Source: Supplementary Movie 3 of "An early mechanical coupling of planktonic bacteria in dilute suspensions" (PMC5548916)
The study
The authors use optical tweezers (a focused infrared laser that holds and moves a single cell) to test whether bacteria in dilute liquid suspensions move independently of one another, in several species.

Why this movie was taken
It is the Vibrio ruber (DSM 14379) example in a set of similar movies of different species. Cells were grown in PYE medium at 28 °C to OD650 = 0.5, stored at 4 °C, and filmed at room temperature. The methods say sodium azide was added to stop the cells' own swimming. One bacterium is held in the trap and moved by hand. Single panel, grey-scale transmitted light on an inverted microscope, no fluorescent marker. The white circle in the first frame marks the initial position of the trap; it is absent from the last frame. The large dark blurred spot is not identified. Recorded at about 50 frames per second; no clock is printed, and the playback speed and total real time are not stated. Scale bar 15 µm.

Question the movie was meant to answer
When one trapped bacterium is moved, what do the other bacteria in the field do, and does this depend on distance or on place in the field?

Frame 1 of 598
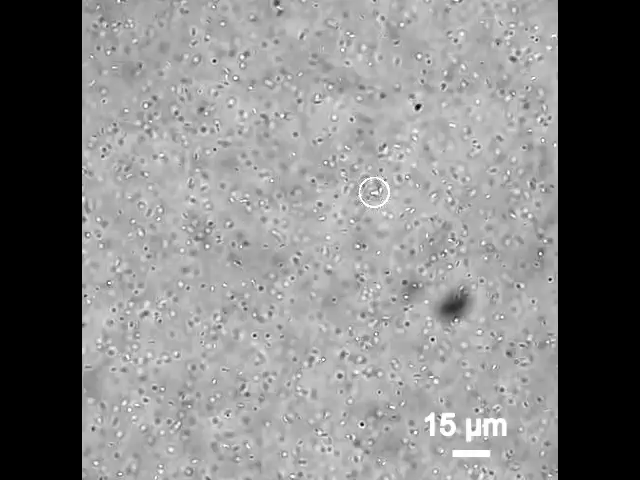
The system is a dilute liquid suspension of *Vibrio ruber*, a rod-shaped marine-type bacterium that in this genus normally swims with a polar flagellum, typically driven by sodium flow across the membrane. Azide blocks respiration and so should starve that motor, leaving cells only Brownian jitter, drift and whatever forces reach them from outside.

At this scale viscosity dominates and inertia is negligible, so a cell moves only while something pushes or pulls it. If only water lies between the cells, dragging one should stir its neighbours in a smooth pattern that weakens with distance. If secreted polymers such as polysaccharide or extracellular DNA join cells, the pull could travel farther and unevenly, moving some cells and sparing others equally close. The trap is a test of which applies.

Here the cells are dispersed singly or in small groups, with gaps of several micrometres and no continuous mat. Their mix of bright and dark images reflects different focal depths, so neighbours in projection may be separated vertically. The circle marks the trap's starting place, holding a bright elongated body with at least one other close beside it. Any connecting material would probably be invisible in transmitted light, and one frame cannot show whether cells are coupled or even still; this is the reference arrangement.

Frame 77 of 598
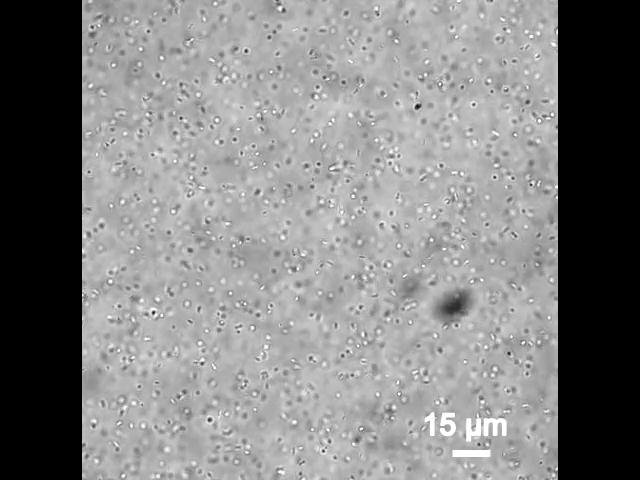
The trap begins to drive its bacterium, and the suspension moves with it. Until frame 56 the cells lack even Brownian jitter, so a held still is being shown. From frame 57 the bright body from the circle can be followed frame by frame: it goes about 17 µm away from the blurred spot by 61, swings about 48 µm toward it by 70, and comes back about 45 µm by 77.

The neighbours shift in the same direction in the same frames and reverse when the trapped cell reverses. During the 48 µm swing, cells within about 15 µm of its path move 4 µm on average, those at 15-30 µm nearly 3 µm, those at 40-60 µm about 1 µm, and those near 100 µm only about 0.4 µm. Cells whose swimming is blocked and that only diffuse would not share a heading or reverse together, so force from the trap reaches them.

The smooth fall with distance is what fluid dragged along by a moving body would give, and an unseen polymer mesh filling the gaps could do the same. The dark speck and blurred spot stay put, so the stage is not carrying the cells; both are probably on glass or in the optics.

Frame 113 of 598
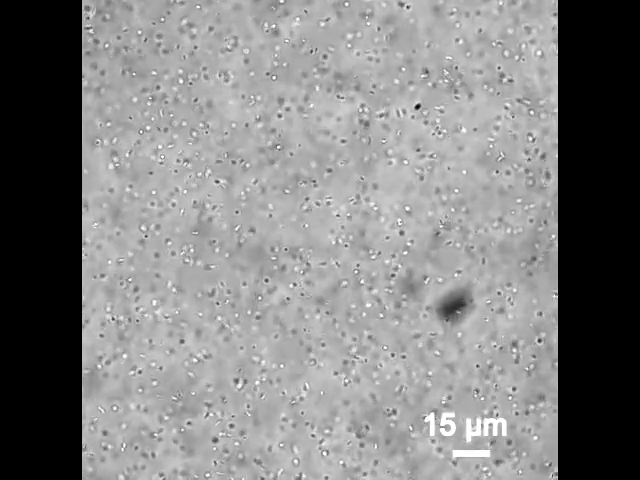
The trapped bacterium makes longer sweeps and is taken to a new part of the suspension, and cells around each path follow it. It travels about 56 µm toward the blurred spot by frame 88, passing close above it, returns nearly 60 µm by 97, continues about 55 µm farther away by 107, then turns back by about 27 µm to 113.

In the 56 µm sweep, cells within about 15 µm of the path move 4.4 µm on average, those at 15-30 µm about 2.4 µm, those at 40-60 µm about 1 µm and those near 100 µm about 0.3 µm, all along the heading. The same cells come back on the return, so the suspension is rocked to and fro and not carried off by a current.

A loose row and a small cluster beside the dark speck keep their arrangement from about frame 101. The trap is by then moving away from them, and at the far end lies about 90 µm from the row, where only a fraction of a micrometre of displacement is expected. Distance from the pull explains their calm without gluing them to glass, and neighbours that move together in nearly the same direction also keep their pattern.

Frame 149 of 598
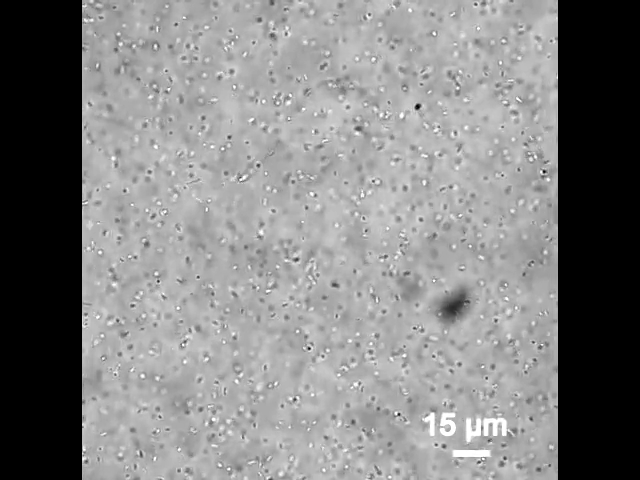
The trap rests and then starts again, which shows what the bacteria do when nothing pulls them. The trapped body comes to a stop by about frame 121 and stays until about 133; during this pause the cells only jitter and tilt, with a shared displacement of about 0.1 µm. The row beside the speck loosens after about 125, so thermal motion alone can dissolve such an alignment.

The trapped body then moves about 31 µm by frame 142 and turns back about 24 µm by 149. On the first stroke, cells within about 15 µm of the path follow by about 2.4 µm, those at 15-30 µm by 1.5 µm and those at 40-60 µm by 0.6 µm. Motion returns to the field when the trap moves, which ties it to the pull and excludes a steady current.

At frame 149 the trapped body is drawn out, and a faint interrupted line of roughly 15-20 µm lies behind it along the path it has just taken. Cells drawn into its wake, or strands trailing from it, could give such a line, but so could image smear behind a fast body.

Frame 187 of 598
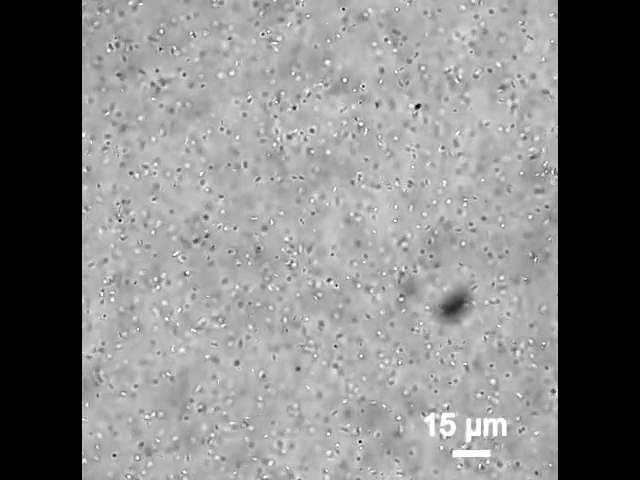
The trapped bacterium is drawn through three long strokes on an oblique line, and the surrounding cells swing with it. It completes the outward stroke with about 40 µm more by frame 158, goes back about 60 µm by 172, and runs out again by about 60 µm to 187. In the 60 µm return, cells within about 15 µm of the path move 3.7 µm on average, those at 15-30 µm about 2.6 µm, those at 40-60 µm 1.2 µm and those near 100 µm about 0.7 µm.

One neighbour shows this directly. A slender, side-on rod about 10-15 µm from the path is carried roughly 6 µm along the outward heading by frame 155-158 and moves part of the way back by 165 after the trap reverses. It rocks between oblique and horizontal as it goes and leaves focus by about 168. Rotation with displacement is what a rod does in a sheared fluid, although a slack tether could also tug it around.

The line seen behind the trapped body at 149 does not last, so it gives no sign of a durable strand.

Loose groups tens of micrometres away keep their patterns because their members move together by a small amount, so their apparent stillness does not mean that they are uncoupled.

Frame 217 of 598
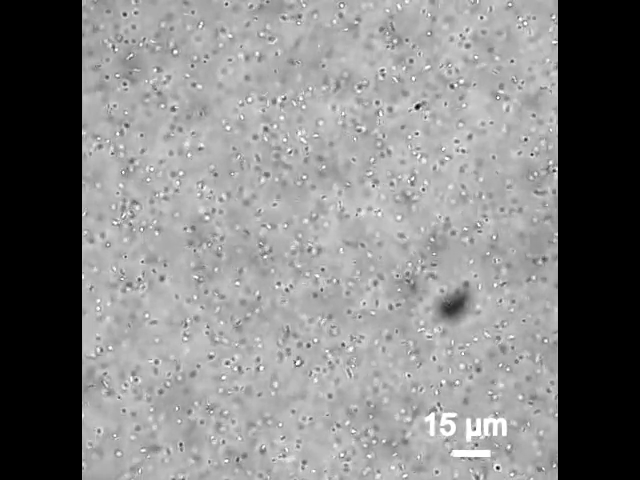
The trapped bacterium creeps about 14 µm to a halt, is held still from about frame 192 to 202, and is then driven about 62 µm by 217. While it is parked, the cells lose their shared motion and show only jitter: their median shift is 0.1-0.2 µm over ten frames. When it moves, cells within about 15 µm of its path follow by about 5 µm, those at 15-30 µm by 2.9 µm, those at 40-60 µm by 1.6 µm and those near 100 µm by 0.6 µm. The conspicuous bright body that holds its place, then appears about 13 µm away at 207 and about 50 µm farther at 217, is therefore the trapped cell.

The pause also gives a clock. The jitter grows by about 0.15 µm² in mean square per frame. A cell of 2.4 by 0.9 µm, the size reported for this strain [PMC3399222], should need roughly 0.1 s in water to spread that far, several times the 0.02 s between frames at the recording rate. Playback is therefore probably accelerated several-fold, provided that swimming is fully stopped, and the trapped cell then peaks near 70-80 µm/s.

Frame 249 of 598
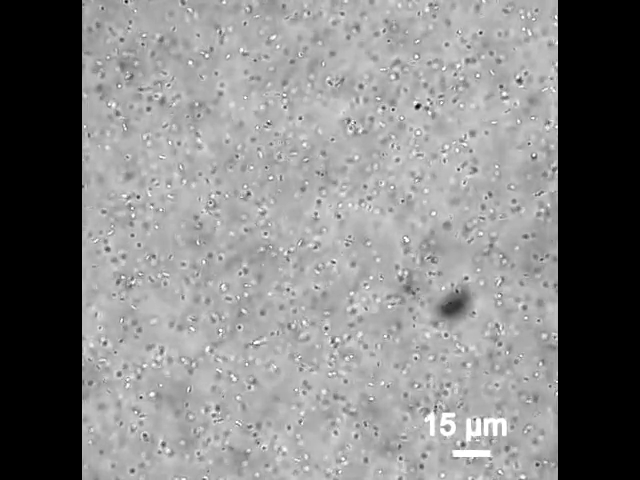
The trapped bacterium now swings back and forth along one oblique path in mid-suspension, and the suspension oscillates with it. It returns about 62 µm by frame 231, goes out again about 57 µm by 245, and has started back by about 14 µm at 249. Its bright, often double image can be followed throughout, so its identity rests on a continuous path and not on looks.

Neighbours reverse with each turn. On the return to 231, cells within about 15 µm of the path move 4.6 µm on average, those at 15-30 µm about 3 µm, those at 40-60 µm 1.5 µm and those near 100 µm about 0.7 µm; on the next outward stroke the values are nearly the same with the direction reversed. A repeatable, reversible response is expected where viscosity dominates, and an elastic mesh would give it too.

The calmer and more disturbed neighbourhoods are therefore nearer to and farther from the path. The row left of the blurred spot keeps its pattern because it moves little and as a unit, while cells close to the path move several micrometres and pass in and out of focus, which makes them hard to recognise from step to step.

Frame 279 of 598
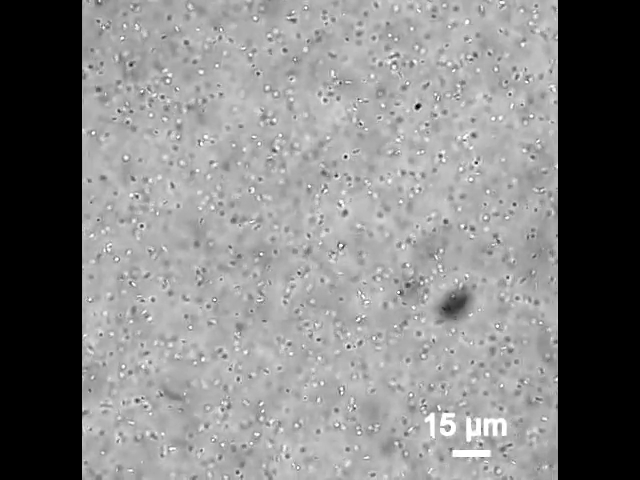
The trapped bacterium finishes its oblique shuttle and is then steered onto a new heading, and the neighbours turn with it. It comes back about 45 µm more by frame 259, goes out about 48 µm by 269, and from there travels about 55 µm toward the dark speck by 279.

The last stroke is fast, up to about 8 µm per frame, and moves cells far around it: about 5.2 µm within 15 µm of the path, 3.4 µm at 15-30 µm, 1.7 µm at 40-60 µm and 0.7 µm near 100 µm, almost all along the new heading. Cells that had been rocked along one axis now move along another, so their direction is set by the trap and not by a standing current or by drift of the stage.

By 279 several cells form a curved row roughly 10 µm long, lying on or close beside the path just taken. The stroke may have swept them into line, either by the flow behind the trapped cell or by polymer attached to it, although rows also form here without a pull.

The trapped cell is at the far end of its new path, well away from this row.

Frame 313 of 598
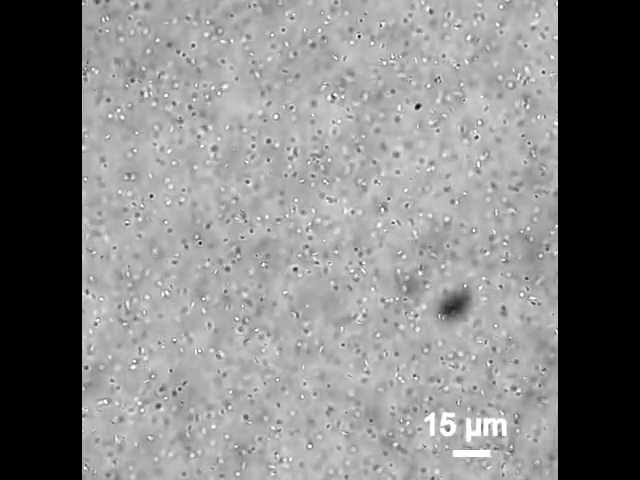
The trapped bacterium is parked, and the whole suspension comes to rest with it. After the fast stroke ends near frame 279, the cells 10-40 µm away slow from about 0.4 to 0.1 µm per frame within two or three frames. They show no clear spring-back: an elastic mesh stretched by the stroke should recoil when the load stops, so either it relaxes quickly or the response is mainly viscous. Until about 293 the cells only jitter and tilt, and the curved row persists for several frames before it loosens.

From about 296 a compact body moves away from the parked position, about 40 µm by 308, and a new stroke starts back along the same line by 313. Around its path the neighbours follow only weakly, by about 1 µm at 10-20 µm and 0.4 µm at 20-60 µm, much less than in the earlier strokes. The trapped body now looks small, so a single cell may drag less fluid or polymer than the double body did, or the trap may have travelled partly empty; it is not followed securely between about 290 and 298.

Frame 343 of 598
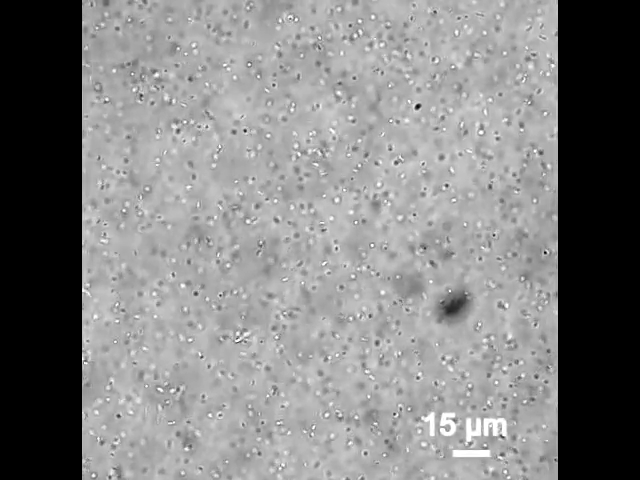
The trapped bacterium is driven along a long oblique line and back, and neighbours out to several tens of micrometres follow both ways. It goes about 57 µm by frame 327 and returns about 56 µm by 343, moving away from the blurred spot on the way back.

On the first stroke, cells within about 15 µm of the path move 5 µm on average, those at 15-30 µm 3.3 µm, those at 40-60 µm 1.9 µm and those near 100 µm 0.8 µm. On the return the values are smaller, 3.7, 2.2, 0.9 and 0.3 µm, for a path of the same length. The suspension is therefore left slightly displaced along the first heading, perhaps because a slow drift adds to one stroke and subtracts from the other.

The loose group that keeps its place about 30 µm above the start of the return path is within this range. Its members shift together by only a couple of micrometres, so its intact pattern is compatible with coupling.

Near the path's end, the bright, parallel oblique rods at 343 include the trapped body itself at its turning point. Cells beside it may have been turned along the heading by shear, but this is only a possibility.

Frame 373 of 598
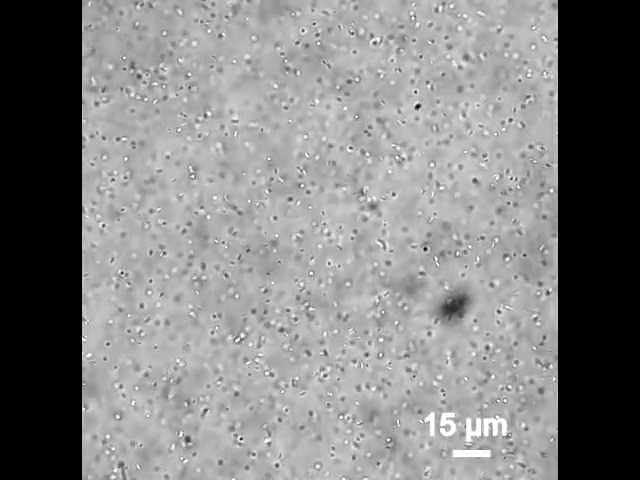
The trapped bacterium is shuttled back and forth over a shorter distance, and its neighbours swing with it. Its bright oblique image, often double, goes out about 30 µm by frame 350, returns by 358, goes out about 35 µm by 366 and is back by about 373. At roughly 0.1 s per frame, as the cells' jitter suggests, each stroke lasts under a second and peaks near 70 µm/s.

The to-and-fro is shared widely. On the stroke to 350, cells within about 15 µm of the path move 4 µm on average, those at 15-30 µm 2.5 µm, those at 40-60 µm 1.2 µm and those near 100 µm 0.7 µm. On the return to 358 they move the other way by 2.7, 1.4, 0.7 and 0.2 µm. A loose group beside the far end shifts with the body by about 3-5 µm, as expected so close to it.

The neighbours start, stop and reverse in the same frames as the trapped body, within the resolution of one frame. So short a delay fits drag through a viscous fluid or a mesh stiff enough to pass the motion on at once; slack tethers that must tighten first should lag.

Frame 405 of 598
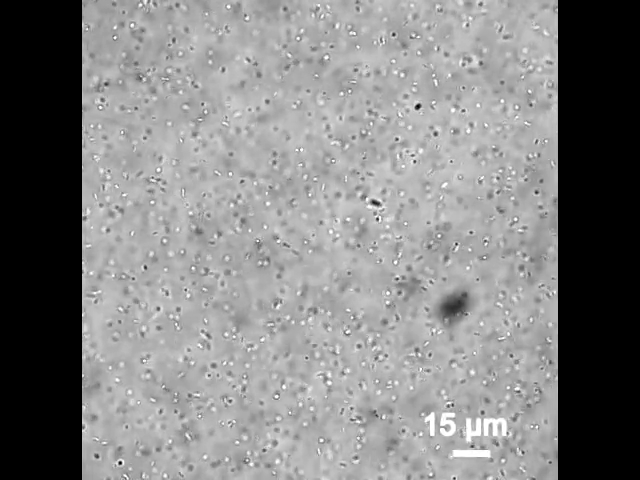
The trapped bacterium continues its shuttle and then changes axis, with the suspension following. Along the old line it goes out about 37 µm by frame 383, back by 391 and out again by 398; from there it is taken about 30 µm toward the region below the blurred spot by 405. Its image is a bright oblique body for most of this time and becomes smaller toward the end.

On the stroke to 383, cells within about 15 µm of the path move 4.8 µm on average, those at 15-30 µm 3.1 µm, those at 40-60 µm 1.3 µm and those near 100 µm 0.8 µm. On the last stroke, along the new axis, the values are lower, 2.5, 1.6, 0.7 and 0.2 µm. A smaller trapped load would pull less, though depth could differ too.

A dark body about 40 µm beyond the path's end, possibly a clump, shows the response of something larger than a cell. It shifts nearly 2 µm along the trap's heading by 390, is back by 395, and sharpens as it comes into focus. Its small return movement is coupling at a distance; it does not speak against it.

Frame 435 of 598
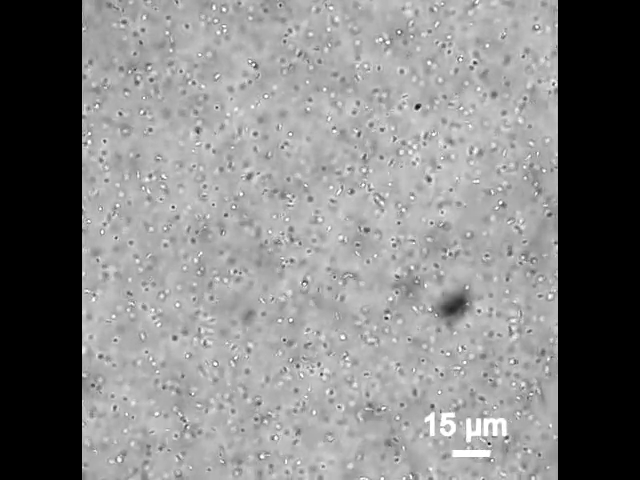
The trapped bacterium is moved back about 16 µm by frame 410, rests until about 418, and is driven out about 31 µm by 426. The neighbours rest when it rests and follow when it moves, but weakly: in the outward stroke, cells within about 15 µm shift 1.9 µm on average, those at 15-30 µm 1 µm and those at 40-60 µm 0.5 µm.

The load in the trap then probably changes. A bright group of cells stays behind at the turning point, while from about frame 430 a compact body, like a single cell seen end-on, travels back along the same axis, about 18 µm by 435. The trap may have lost one cell and caught another, or shed some companions; between 426 and 430 it cannot be followed securely.

The dark body seen before, now about 5-6 µm long, shifts nearly 4 µm by 408, in the heading of the trap's return, and then stays while it turns from nearly horizontal to oblique and becomes a double streak. Its displacement follows the trap; its slow turning while the trap rests could be thermal. A rod or cell pair tilting and changing depth would look like this.

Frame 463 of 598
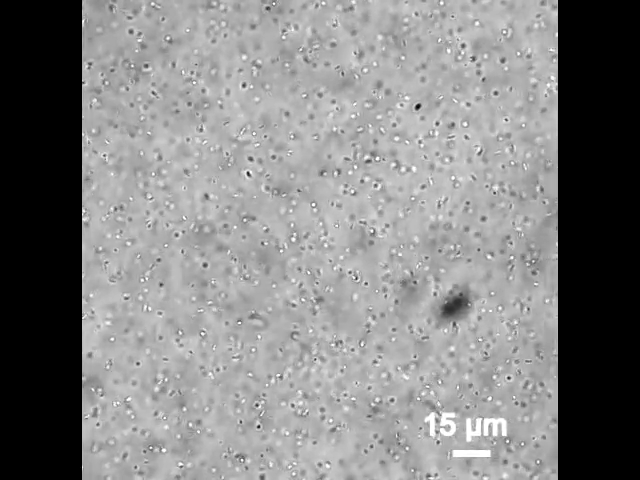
A compact trapped body, probably a single cell, is now shuttled along the oblique axis below the blurred spot, and it stirs its surroundings less than the larger bodies did. It turns near frame 437, goes out about 35 µm by 446, back about 31 µm by 457, and is about 27 µm out again by 463.

On the outward stroke, cells within about 15 µm of the path follow by 1.8 µm on average, those at 15-30 µm by 1.2 µm and those at 40-60 µm by 0.5 µm; near 100 µm the shift is about 0.1 µm, too small to separate from jitter. Strokes of similar length with a large double body in the trap moved neighbours roughly twice as far. Fluid drag scales with the size of the moving object, and a group trailing polymer would also pull more.

Two darker, larger bodies stay nearly in place while changing focus. One lies about 80 µm from the path, where almost no displacement is expected. The other lies about 25 µm beyond the path's inner end, shifts 2-3 µm and becomes bright arcs by 463, as an object tilting or changing depth would. Neither argues against coupling.

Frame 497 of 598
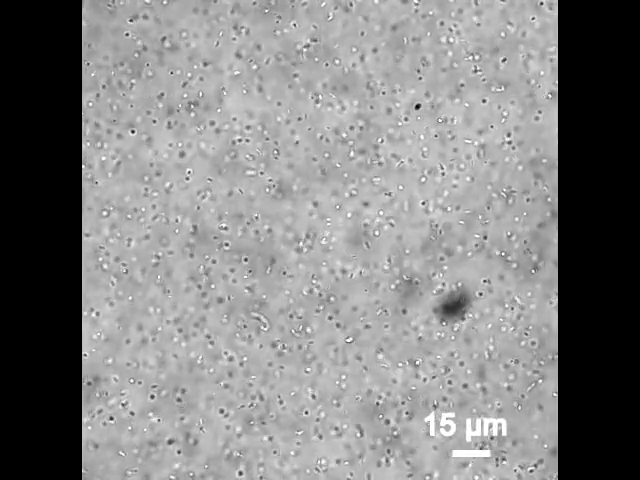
The trapped bacterium is shuttled steadily along the oblique axis below the blurred spot, and its pull grows again. It reaches the outer end by frame 468, comes back about 38 µm by 480, goes out about 39 µm by 493, and is about 17 µm into the next return at 497.

Its image becomes a bright, often double body from about 479, so a second cell has probably joined it or it has tilted. With that, the response of the neighbours rises: on the return to 480, cells within about 15 µm of the path shift 2.2 µm on average and those at 15-30 µm 1.4 µm, while on the next outward stroke of the same length they shift 3.6 and 2.2 µm. More cells in the trap would drag more fluid, and any polymer attached to them.

The larger body about 20 µm beyond the inner end sharpens into a curved shape about 9 µm long, perhaps a filament or joined cells. It shifts only 1-2 µm in the sampled frames, about what other cells do at that distance from the path, so it neither escapes the pull nor shows a rigid link.

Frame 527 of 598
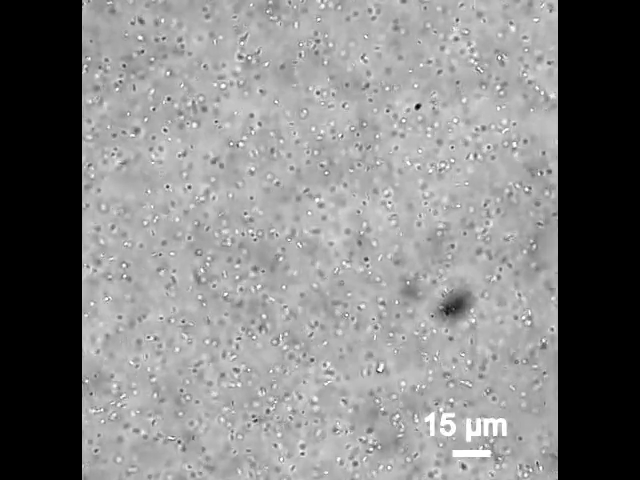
The trapped bacterium is driven repeatedly along one oblique axis, and the suspension answers each stroke. A compact bright body, larger than most single cells and perhaps a pair, reaches the inner end by frame 503, goes out about 38 µm by 511, back about 38 µm by 520 and out again to nearly the same place by 527.

On the return to 520, cells within about 15 µm of the path move 3.9 µm on average, those at 15-30 µm 2.4 µm, those at 40-60 µm 1.2 µm and those near 100 µm 0.7 µm, and they come back on the next stroke. Relative to the trapped cell, neighbours at 10-20 µm keep about a tenth of its motion and those at 40-50 µm about 4%. This smooth fall resembles the flow around a body pulled through fluid, and leaves no edge at which a linked cluster would end.

A loose group over 100 µm above keeps roughly its place, as expected where displacements fall below half a micrometre.

The curved body fades by 507 and is lost by 512, probably leaving focus, which makes attachment to the glass a poorer explanation for its earlier place.

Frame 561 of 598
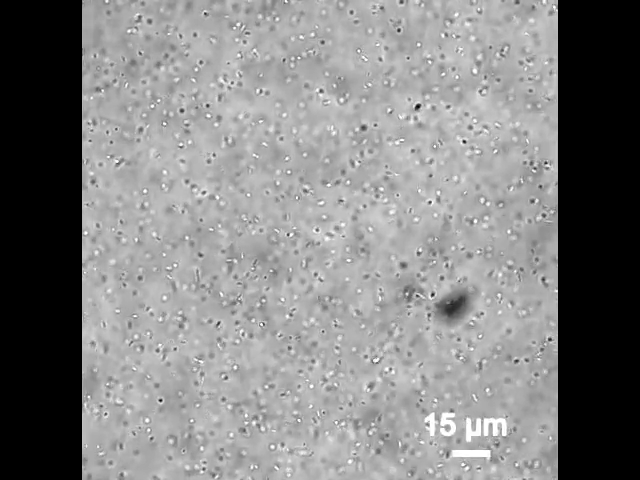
The trapped bacterium is now worked along a steeper oblique axis that ends just above the blurred spot, and cells all around this path move with it. From near frame 529 it advances about 47 µm by 539, returns about 48 µm by 549, goes about 25 µm out by 556, and is about 24 µm back by 561. Its turning points at one end agree within a few micrometres.

On the long advance, cells within about 15 µm of the path follow by 5.1 µm on average, those at 15-30 µm by 3.5 µm, those at 40-60 µm by 1.6 µm and those near 100 µm by 0.7 µm; on the return they move back by nearly the same amounts. Almost every part of the suspension within about 60 µm shares the heading.

The group of rods about 30 µm to the side, which shifts at most 2-3 µm between 538 and 550, therefore moves as its distance predicts. The faint smear beside the blurred spot stays exactly in place while free cells are displaced around it, so it is probably on glass or in the optics and says nothing about coupling.

This rules out independent motion of the cells, but a soft mesh and viscous fluid would look alike here.

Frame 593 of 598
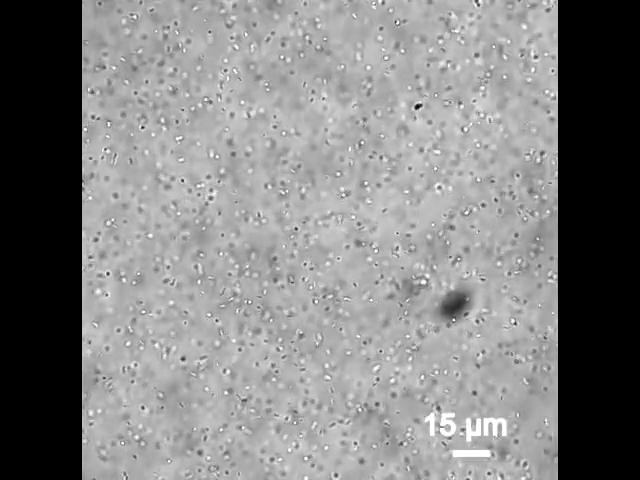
The trapped bacterium makes its last strokes and is brought to rest beside the blurred spot. It reaches one end at frame 564, goes about 33 µm by 570, back about 31 µm by 579, and then makes a final stroke of about 43 µm that ends against the faint smear next to the spot at 586-587. It is followed in every frame of this stroke, so it, or the small group held with it, is the bright body that then sits there to 593.

In the final stroke, cells within about 15 µm of the path move 5.4 µm on average, those at 15-30 µm 3.5 µm, those at 40-60 µm 1.6 µm and those near 100 µm 0.7 µm. When the trapped body stops, they slow from nearly 1 to about 0.2-0.3 µm per frame within two or three frames, and creep slightly onward. No recoil is seen, so any elastic strain was small or relaxed at once.

The intervals in which neighbours seem to keep their pattern, such as 561 to 566, contain a turn of the trap: the cells go out and come back. Near 100 µm the displacement is no larger than jitter, so pattern loss there reports thermal motion and changes of depth.

